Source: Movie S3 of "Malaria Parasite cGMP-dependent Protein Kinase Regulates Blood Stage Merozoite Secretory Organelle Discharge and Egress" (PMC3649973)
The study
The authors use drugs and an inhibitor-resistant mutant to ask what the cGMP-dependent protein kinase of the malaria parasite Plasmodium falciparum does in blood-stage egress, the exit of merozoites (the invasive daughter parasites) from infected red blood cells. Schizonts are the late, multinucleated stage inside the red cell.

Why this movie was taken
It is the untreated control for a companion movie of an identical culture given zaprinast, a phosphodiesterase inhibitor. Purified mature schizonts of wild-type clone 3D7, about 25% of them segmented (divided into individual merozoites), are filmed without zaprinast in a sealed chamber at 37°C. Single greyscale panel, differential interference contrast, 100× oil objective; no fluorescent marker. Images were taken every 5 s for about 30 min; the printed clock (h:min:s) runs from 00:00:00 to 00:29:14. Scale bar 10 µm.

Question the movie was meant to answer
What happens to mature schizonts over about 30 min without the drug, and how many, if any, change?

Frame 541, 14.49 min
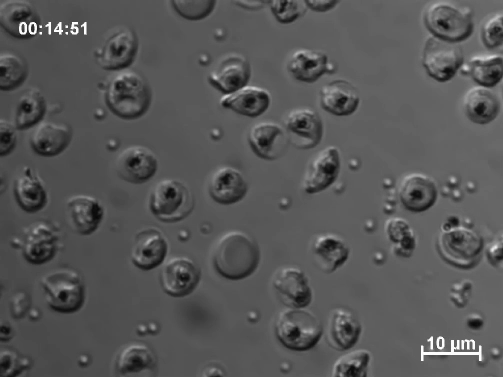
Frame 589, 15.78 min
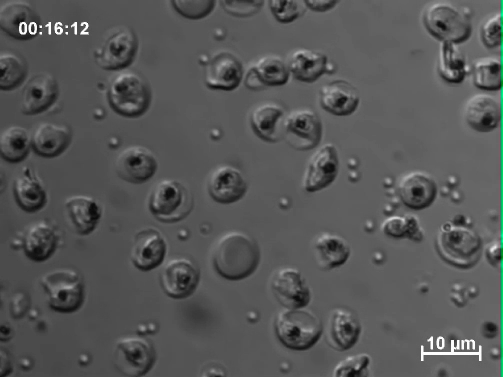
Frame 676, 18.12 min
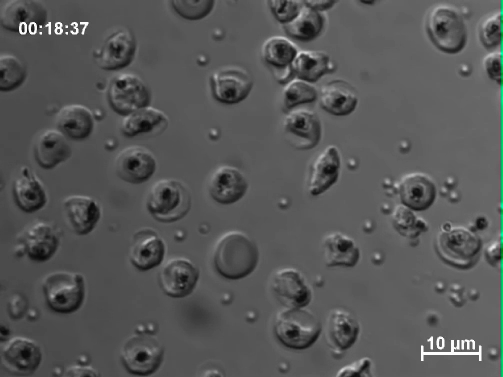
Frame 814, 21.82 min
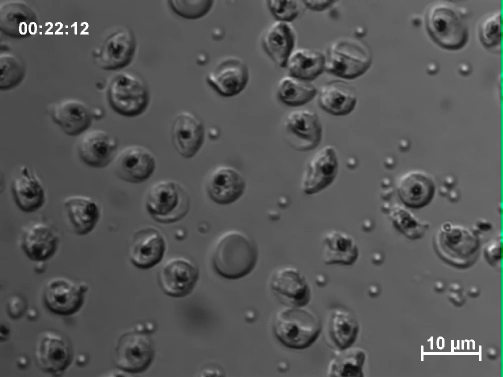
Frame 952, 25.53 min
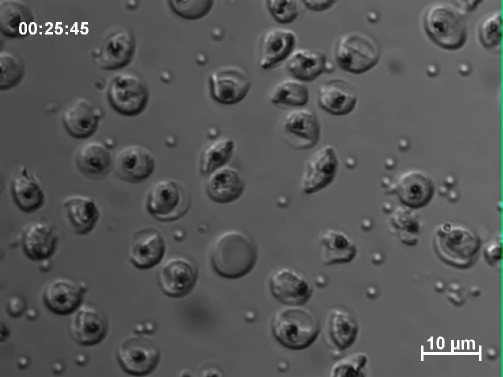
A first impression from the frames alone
An untreated schizont shrinks around its merozoites, then waits about 11 min before bursting. Seen: the scalloped mass draws in from about 9 to about 6 µm between about 13:56 and 14:51. It stays a knobbly, pigmented ball until 26:03 and is a spray of separate merozoites at 26:07. Established: host-cell shrinkage and leakiness precede egress, usually by minutes, and a vacuole that opens while the red cell stays shut is the state expected when cysteine proteases are blocked. Inference: this cell may have completed the early steps and then stalled at red cell rupture with no inhibitor present. If so, the last membrane has its own checkpoint, or a rate that can fail, and the time between shrinkage and rupture is not fixed. It is one cell, and DIC does not show either membrane.

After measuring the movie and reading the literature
A schizont shrinks, waits, then bursts
One untreated malaria-infected red cell let its daughter parasites spread inside it, drew in around them, and stayed together for about 11 more minutes before bursting within about 5 seconds, a long wait that is probably the slow end of the normal range.

Untested first: DIC shows neither membrane, so when the vacuole opened, whether the red cell was leaky, and why the wait was long cannot be tested in these movies. The finding rests on one cell.

Before merozoites leave, the vacuole around them must open, then the red cell. In this untreated cell, a smooth disc with an off-centre parasite lasts until about 11:30. Granules then spread through the clear cytoplasm, the outline becomes scalloped, and the cell draws into a ball by about 14:51. It stays a ball until 26:03 and is a spray of merozoites at 26:07. On calibrated axes it goes from about 9 by 8 um to about 6 by 7 um. Lower-rim width falls from 7.6 to 5.1 um, but then reads 5.7-6.1 um, and its control cells failed. Area masks showed the shrinkage poorly. I therefore trust the images more than the traces. Field sharpness is steady.

The likely order, vacuole first and red cell later, fits an E64 cell in Movie S2 (1 of 1 followed), which spreads, shrinks and never releases, and published work in which E64 or loss of SERA6 blocks only the red cell step. It remains an inference for this cell.

The full sequence with a long wait was seen in 0 of 3 other movies. In Movie S4 one cell stayed knobbly for many minutes, its vacuole opening unseen; one formed a rosette that did not disperse; two burst about 3.5 min after a visible shape change. In Movie S1 none of 3 cells showed it.

Is the wait unusual? Vacuole rupture to egress averages 446 s, SEM 25, n=74, a standard deviation near 217 s by my conversion. Control shape changes average 6.8 min, SEM 0.6, n=55, a standard deviation near 4.5 min. A wait of 11 to 14 min lies one to two standard deviations out. Against this, that paper says 'less than 10 min', and I saw no individual points. A slow normal cell is the best reading; a separate checkpoint is not shown.

A rival stays open: knobs like merozoites lie outside the body from about 14:10, so the red cell may have opened partly, although most merozoites left together.

The source paper says only 'low levels of egress' for Movie S3; Figure 4 and the text of Text S1 give no single-cell timing. Two earlier timing papers could not be opened. What is new is one slow uninhibited cell.

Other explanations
1) A true stall at the last membrane without inhibitor. For: 11 min as a ball, E64-like state, longer than the under-10-min statement, faster bursts in 2 zaprinast cells. Against: 1 cell, within about 2 s.d. of published means, no marker. Probability 0.12. 2) The red cell opened partly at about 13:10-14:50, some merozoites got out and the rest were held in a collapsed envelope. For: knobs outside the body at frames 523-601, changing position round the surface; clusters held in partly ruptured membranes are reported for SERA5-null parasites. Against: most merozoites leave together in one step; other stray merozoites are in the field. Not testable in DIC. Probability 0.16. 3) Vacuole intact in the ball, the red cell alone shrinking ('flower'). For: compact smooth lower rim after frame 600. Against: granules spread through the whole cell first. Probability 0.06. 4) Rotation, focus or drift. Against: steady sharpness, outline not back to 9 um; but the control for the width measure failed. Probability 0.01.

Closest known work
Nearest opened: PMC13183284 (passages; 2026): labelled vacuole, rupture to egress 446 +/- 25 s SEM, n=74. Same: vacuole first, red cell minutes later. Differs: C1 washout, marker, mean about half this wait. PMC3564835 (passages): control shape changes with red cell shrinkage, 6.8 +/- 0.6 min SEM, n=55, 'less than 10 min'. Same: shrinkage then release without inhibitor. Differs: read as vacuole swelling, shorter. PMC8167364 (passages): SERA6- or MSA180-null parasites open the vacuole but not the red cell. Same state, genetic block. PMC5500368 (passages): DIC sign of vacuole rupture, E64 block of the red cell step, clusters in SERA5-null. PMC11731718 (passages): order of steps. PMC6368063 and PMC3541015, the direct earlier timing papers, could not be opened: leads only. Left as new: one uninhibited cell with a long wait, nothing about cause.

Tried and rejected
Texture area masks merged the target with neighbours and knobs and missed the pale rim; not used. Burst finder was dominated by frame edges and corrupted frames. Circle fits before shrinkage were unstable and control cells failed. A delay distribution across cells of S1 and S4 was not obtained and cannot be now, as tool calls are used up. Dropped from the first version: that the outside knob was shown to be one and the same merozoite gliding, and that shrinkage was well measured by the width trace.

